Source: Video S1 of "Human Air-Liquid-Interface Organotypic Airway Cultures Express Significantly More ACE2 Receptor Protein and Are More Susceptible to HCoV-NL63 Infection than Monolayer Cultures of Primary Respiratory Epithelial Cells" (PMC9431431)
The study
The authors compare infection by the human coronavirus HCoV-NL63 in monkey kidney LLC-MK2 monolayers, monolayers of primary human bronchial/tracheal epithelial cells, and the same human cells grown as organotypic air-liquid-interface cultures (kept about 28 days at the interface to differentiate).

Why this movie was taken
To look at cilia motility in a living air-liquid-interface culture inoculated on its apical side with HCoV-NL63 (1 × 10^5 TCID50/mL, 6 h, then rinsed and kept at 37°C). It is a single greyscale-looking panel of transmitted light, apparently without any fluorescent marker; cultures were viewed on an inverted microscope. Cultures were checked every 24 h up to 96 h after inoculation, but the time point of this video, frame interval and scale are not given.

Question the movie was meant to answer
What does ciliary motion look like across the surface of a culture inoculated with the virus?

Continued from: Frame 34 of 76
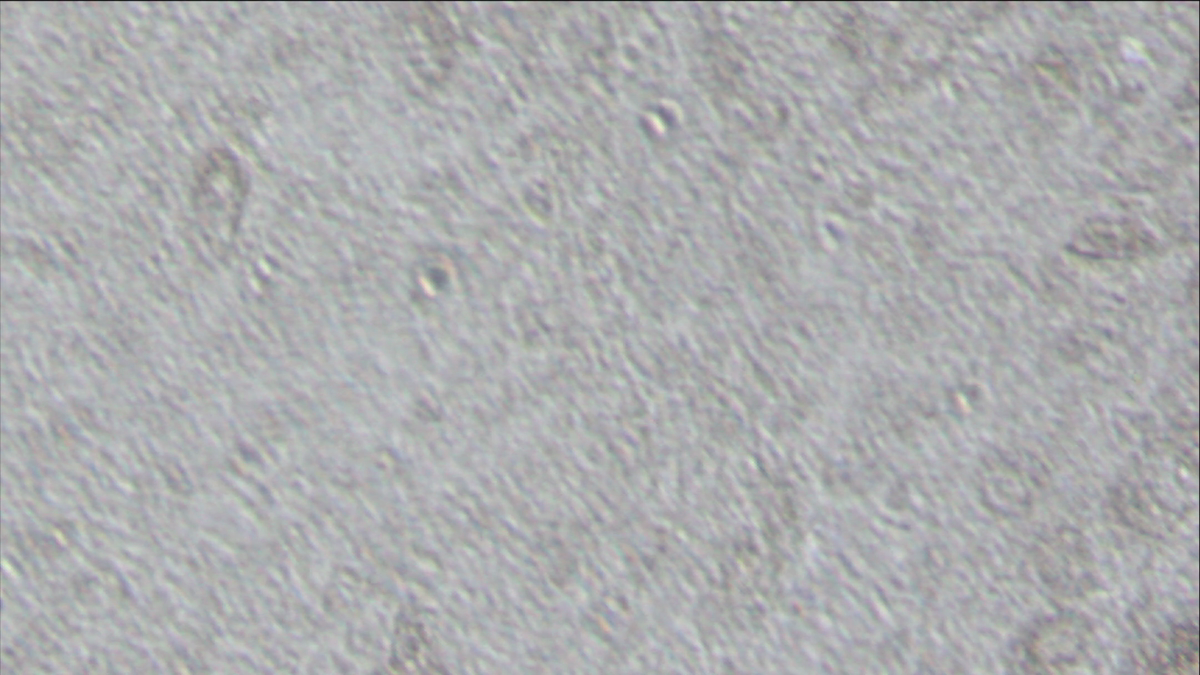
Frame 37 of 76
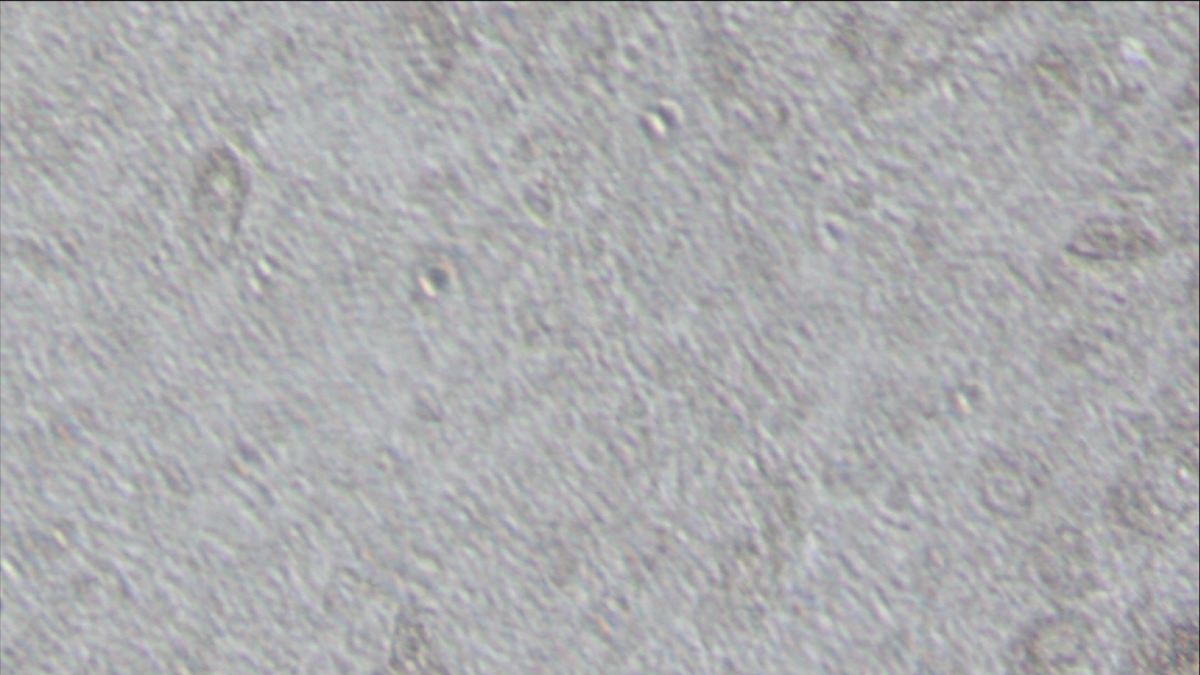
Ciliated cells continue to beat in their scattered patches while the refractile droplet or cell neither rocks nor shifts against the streaks beside it. It rests in a gap between active patches, so no cilia would be expected to push it.

How the beating is distributed bears on cause. In other airway cultures, respiratory viruses often infect only some ciliated cells, at least early on, so direct damage to infected cells could leave beating neighbours between still patches, and such a patchwork is what this sheet shows. The same pattern is ordinary in uninfected cultures: in one set of human bronchial cultures, beating cilia covered from none to 70% of the surface, averaging 16% in controls [PMC5799192]. Patchiness fits HCoV-NL63 without pointing to it.

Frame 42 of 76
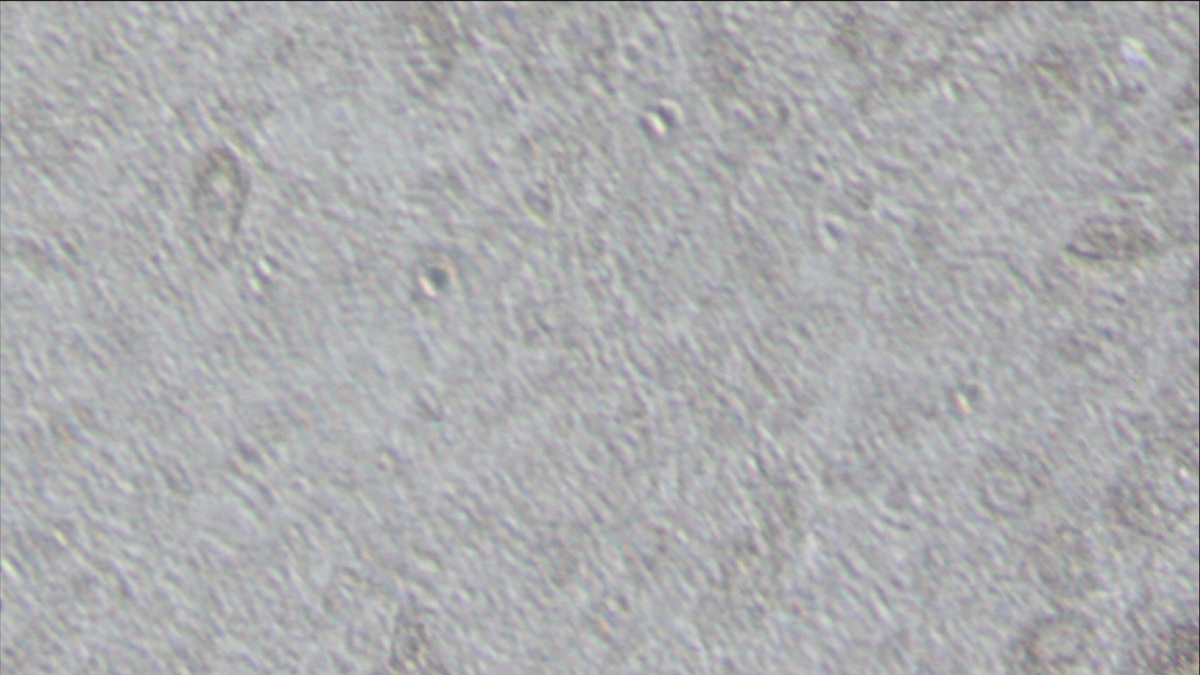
Ciliary beating is continuous in some patches and fitful in others. The patch just beyond the oval outline keeps its quick, even swing, and the one against the oval gives another short pulse. Of the two small patches on the far side of the droplet, one now pulses again after about fifteen quiet frames, while the other is returning from a second slow swing of its own.

Airway cilia normally beat without long pauses, so the slow pair may be sluggish, loaded with mucus, or beating faster than the camera samples and only seeming slow. The patches are not paced together, so each cell group is probably driven by its own dyneins and local load rather than by a shared flow. The droplet or cell between them stays still.

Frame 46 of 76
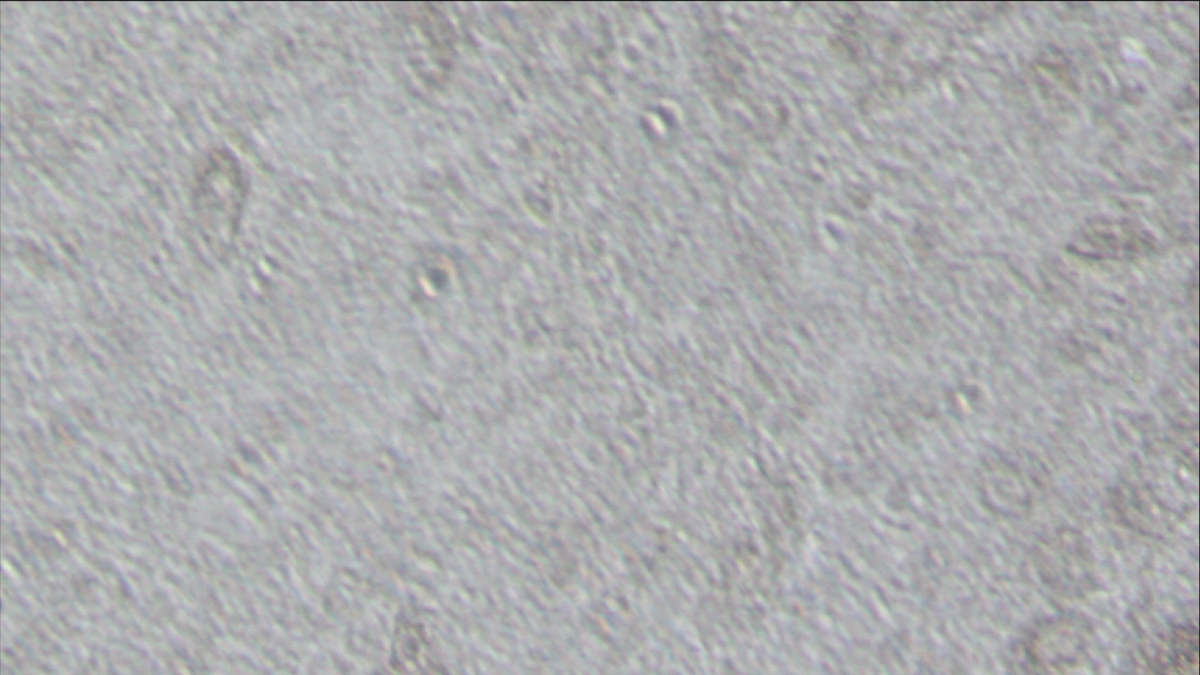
The ciliated patches continue to beat, while the slender streaked body, the fine streaks beside it and the small refractile body near it remain still. The fitful patch beyond the droplet finishes its pulse, and a patch at the end of the row toward the slender body begins a second slow excursion.

What this partial activity means depends on the mock-inoculated culture. The companion movie of that culture also shows scattered patches of beating, over about 7% of its field compared with about 4% here. Beating cilia in both argue against a complete stop in this culture. The smaller active area would fit some loss after HCoV-NL63, but one field of each cannot separate that from uneven ciliation, and the file's treatment is itself not fully certain.

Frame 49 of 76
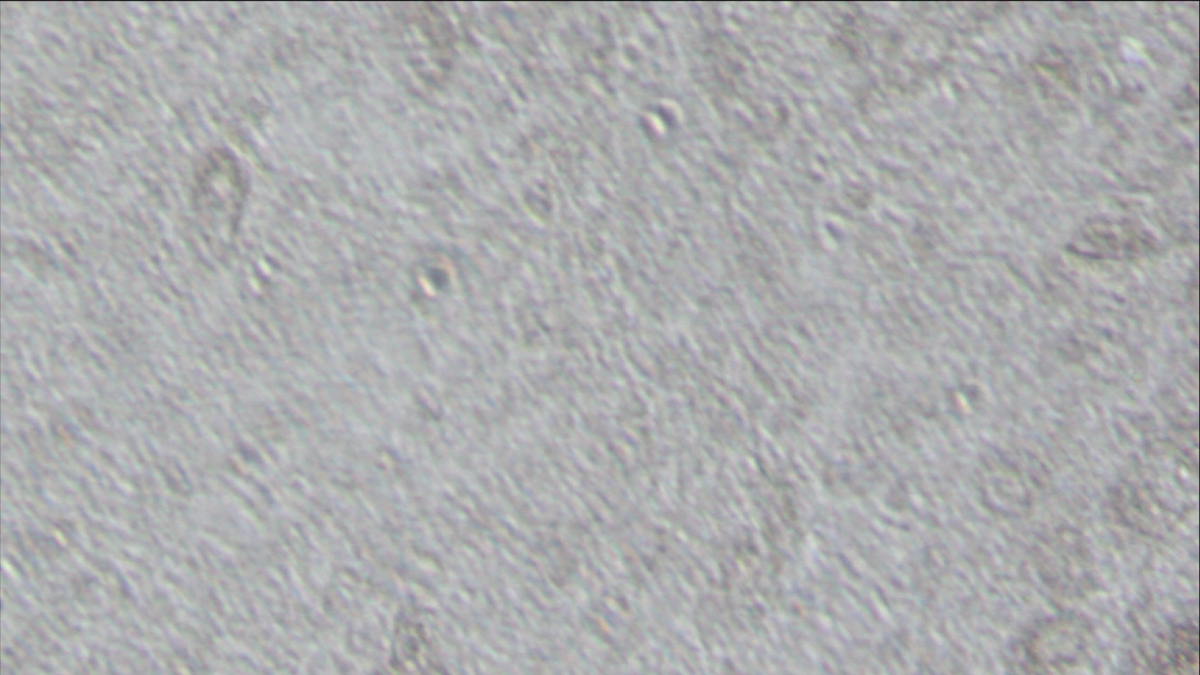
The patch against the oval outline beats again, about eight frames after its last swing, and the middle and row patches keep moving too. Its swing is lopsided: a short excursion, then a longer spell near the opposite state. Airway cilia do beat asymmetrically, with an effective stroke and a recovery stroke, so this may reflect the beat cycle, but the image does not show which stroke is which.

The refractile droplet or cell and the paired small bodies keep their shape and spacing nearby, in areas without beating. If the exposure lasts as long as a fast stroke, very quick cilia would blur into a steady haze, so the smoother, paler areas could hide some beating. The active patches show that at least part of the ciliary movement is slow enough, or slow-looking enough, to be caught.

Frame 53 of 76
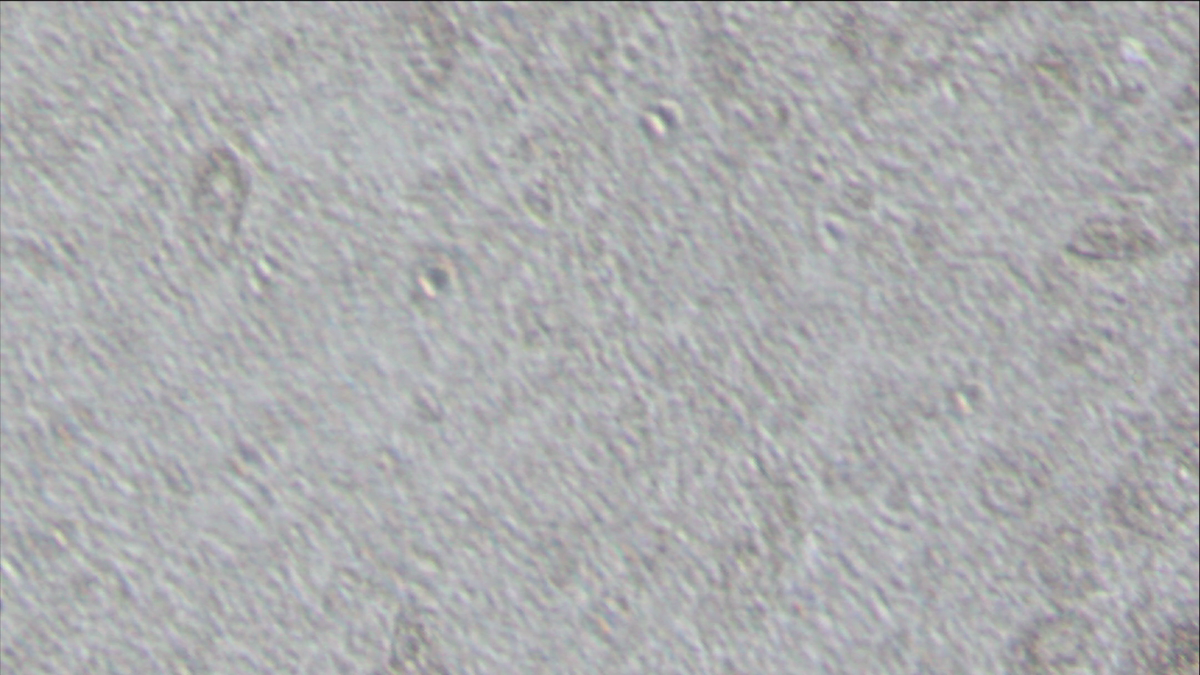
Ciliated cells keep beating in the same patches, so those cells still have axonemes whose dyneins are fuelled and working. The patch just beyond the oval outline swings on at its usual pace, and the middle patch reverses again.

The quiet areas are harder to read. Cells there could have lost cilia: in other airway cultures, SARS-CoV-2 strips away axonemes and lowers FOXJ1, the master regulator of ciliogenesis [PMC8285531], and HCoV-NL63 uses the same ACE2 receptor. They could also hold stalled cilia under thick mucus, or be secretory cells that never had any. Staining for axonemal tubulin, or electron microscopy of the apical surface, would separate missing from stalled cilia. The frames do show that whatever happened to this sheet has not stopped every ciliated cell.

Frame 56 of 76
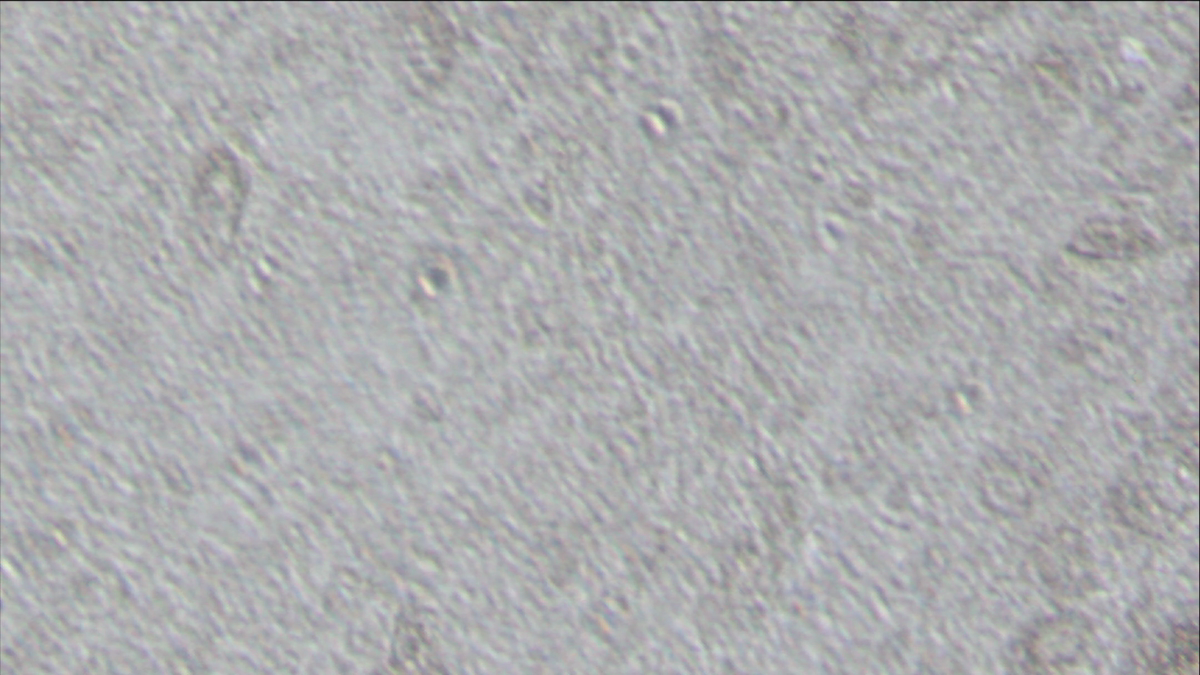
The ciliated patches continue to beat, but no material moves across the sheet. The refractile droplet or cell, the paired small bodies and the oval outline keep the same spacing.

Beating and clearance are separate steps. Cilia move mucus only when enough of them push the same way, so isolated patches with their own rhythms may stir the fluid above them without carrying it off. If that holds here, mucus, virus and shed cells would linger over the wide quiet areas even though some cells are working. In an airway this would make secondary infection easier. That consequence is inferred, because no clearly free particle is in view to test transport. The cell borders are not resolved, so small gaps in the layer could be missed.

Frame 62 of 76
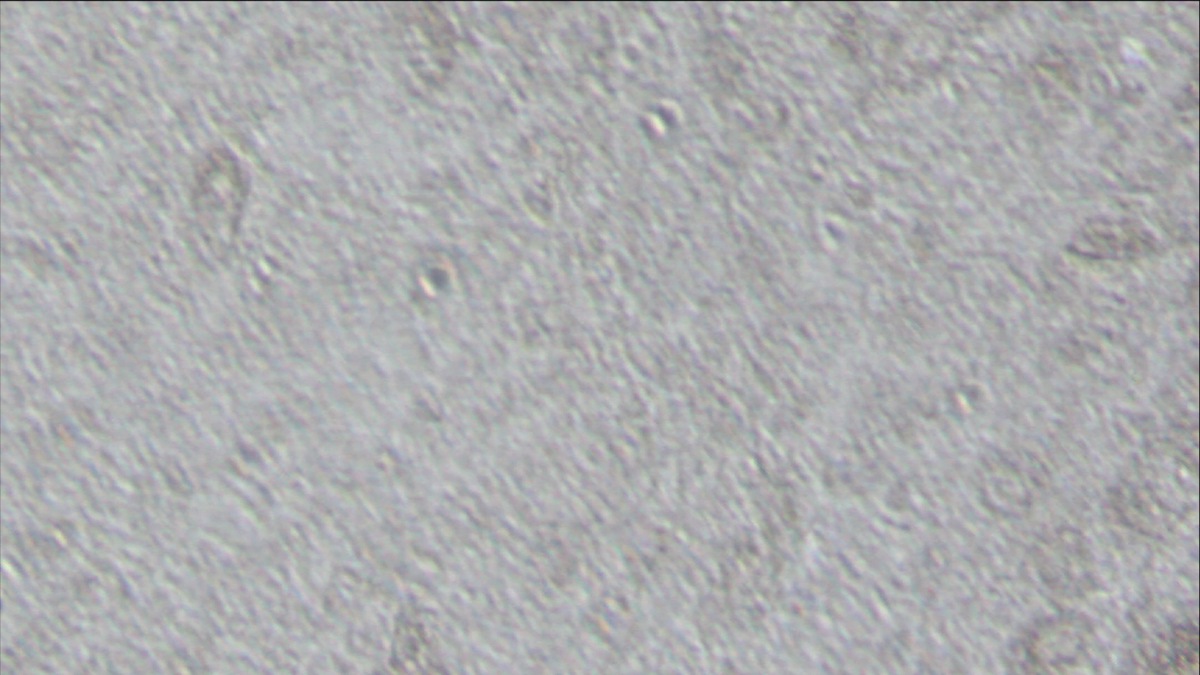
Ciliated patches beat on through this stretch: the patch against the oval outline gives another short swing, and both small patches beyond the droplet move, one in a brief pulse and the other in a slower one.

The surface still carries nothing. Slow clearance would show as creep that adds up, yet the droplet or cell, the oval outline and the paired bodies keep their spacing. In other human bronchial cultures, mucus over well-organised cilia moves at up to about 200 micrometres per second, and circular flow grows with the density of beating cells [PMC5799192]. The sparse patches here may be too far apart to join into such a flow. Bodies stuck in the layer would look just as still, so the movie shows beating without evidence of transport, not proof that transport has failed.

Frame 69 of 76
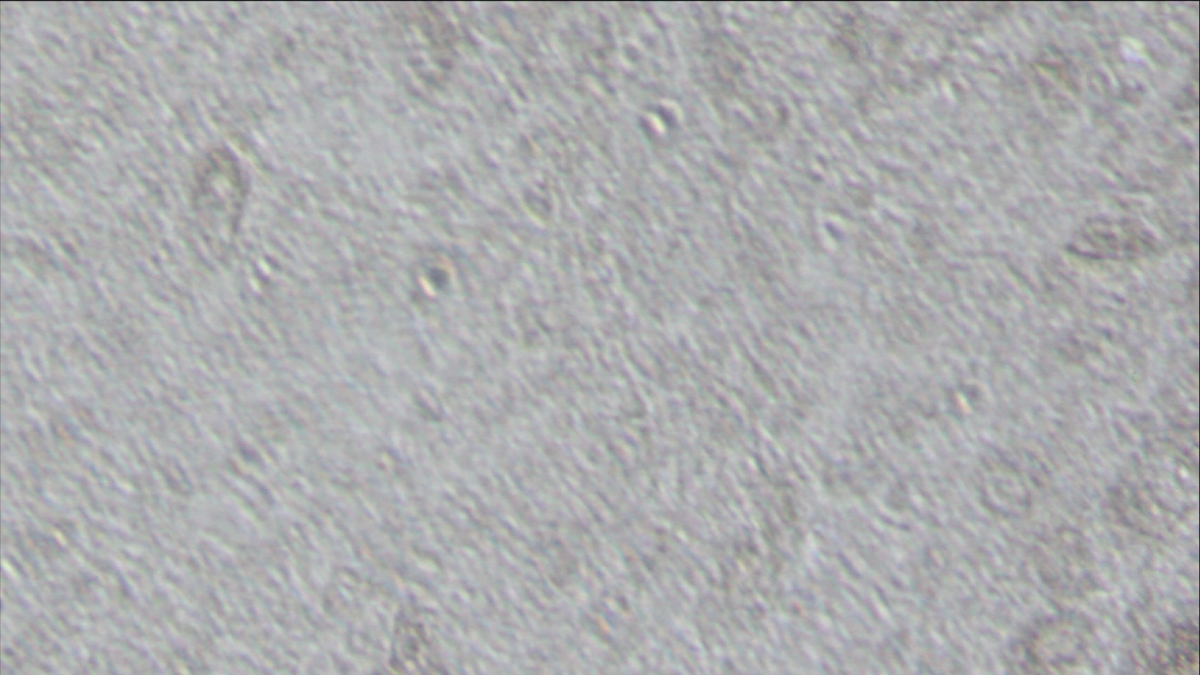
The ciliated patches continue to beat at the same sites, including the middle patch, the pair near the oval outline and the row toward the slender body. The small patch beyond the droplet pulses again, about eleven frames after its last pulse, so its slow activity is recurrent.

The droplet keeps the same bright and dark sides, so the focal plane did not move noticeably. The movie therefore samples one depth, and cilia well above or below it would be missed. Uneven surface height could account for some of the quiet areas, since only cells whose cilia tips reach this plane would show clear movement. The area of beating seen here is best taken as a minimum.

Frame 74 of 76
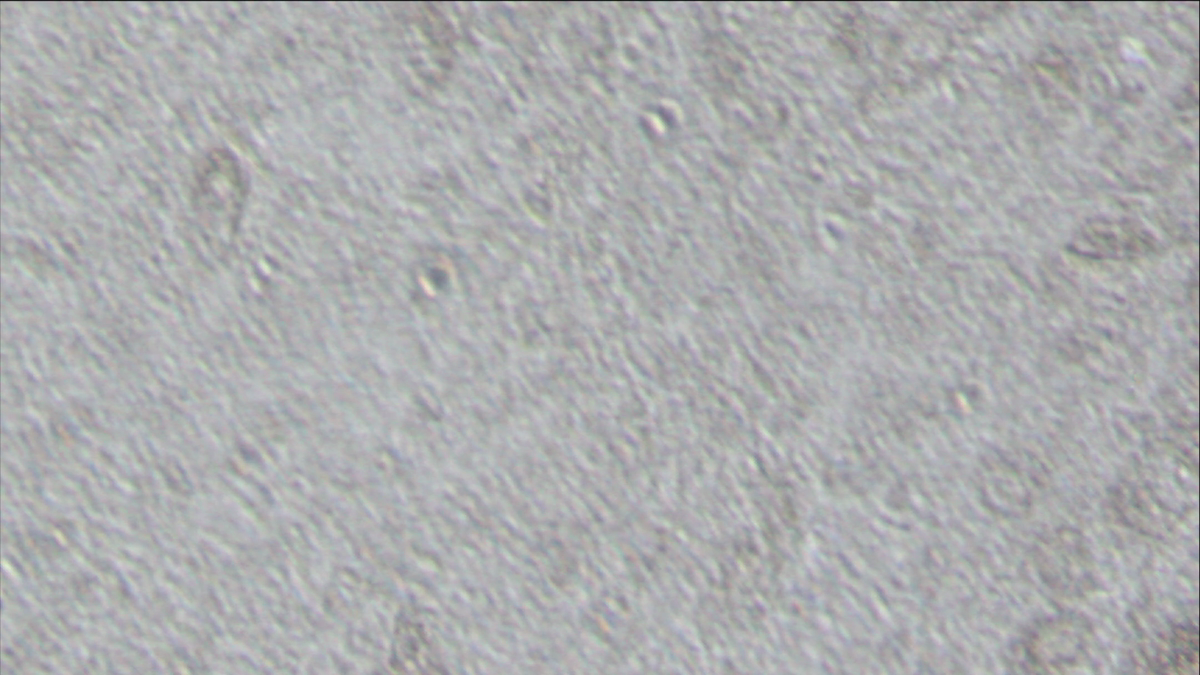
Ciliated cells are still beating near the end of the run, in the same patches as before, with another short swing from the one against the oval outline. No active patch has stopped and no new one has clearly started, so the culture is in a steady state of sparse, local motility over this short recording.

The beating patches are unevenly spread: most lie in the part of the sheet around and beyond the oval outline and the middle, and almost none lie in the third containing the ringed outlines. Air-liquid-interface cultures often ciliate unevenly, so other fields could be busier or quieter. One short recording cannot show whether cilia were lost earlier or never formed in the quiet cells, so a role for HCoV-NL63 remains possible but is not demonstrated.

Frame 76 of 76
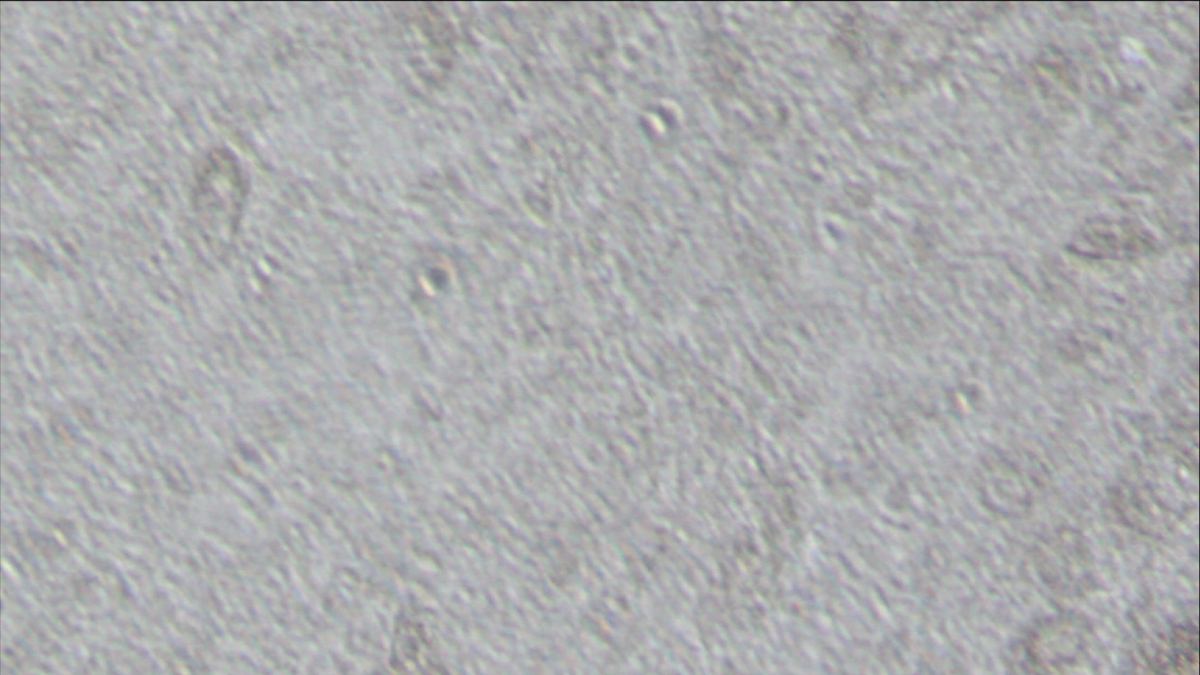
The epithelium ends the run as it began, with ciliated cells beating in a dozen or so small patches and the sheet between them still. The quickest steady patch, just beyond the oval outline, has beaten about fourteen times and its neighbour against the oval about ten, while the droplet, the paired small bodies and the oval hold their places. So in this field the movie answers its question with patchy local ciliary motion, covering about 4% of the surface, and no visible transport.

The likeliest biology is a sparsely motile culture: working cilia on scattered cells, too few or too poorly coordinated to move anything in view. HCoV-NL63 could have reduced the number of beating cells, but ordinary uneven ciliation would look the same. Earlier footage of this culture, more fields and a cilia stain would be needed to decide.

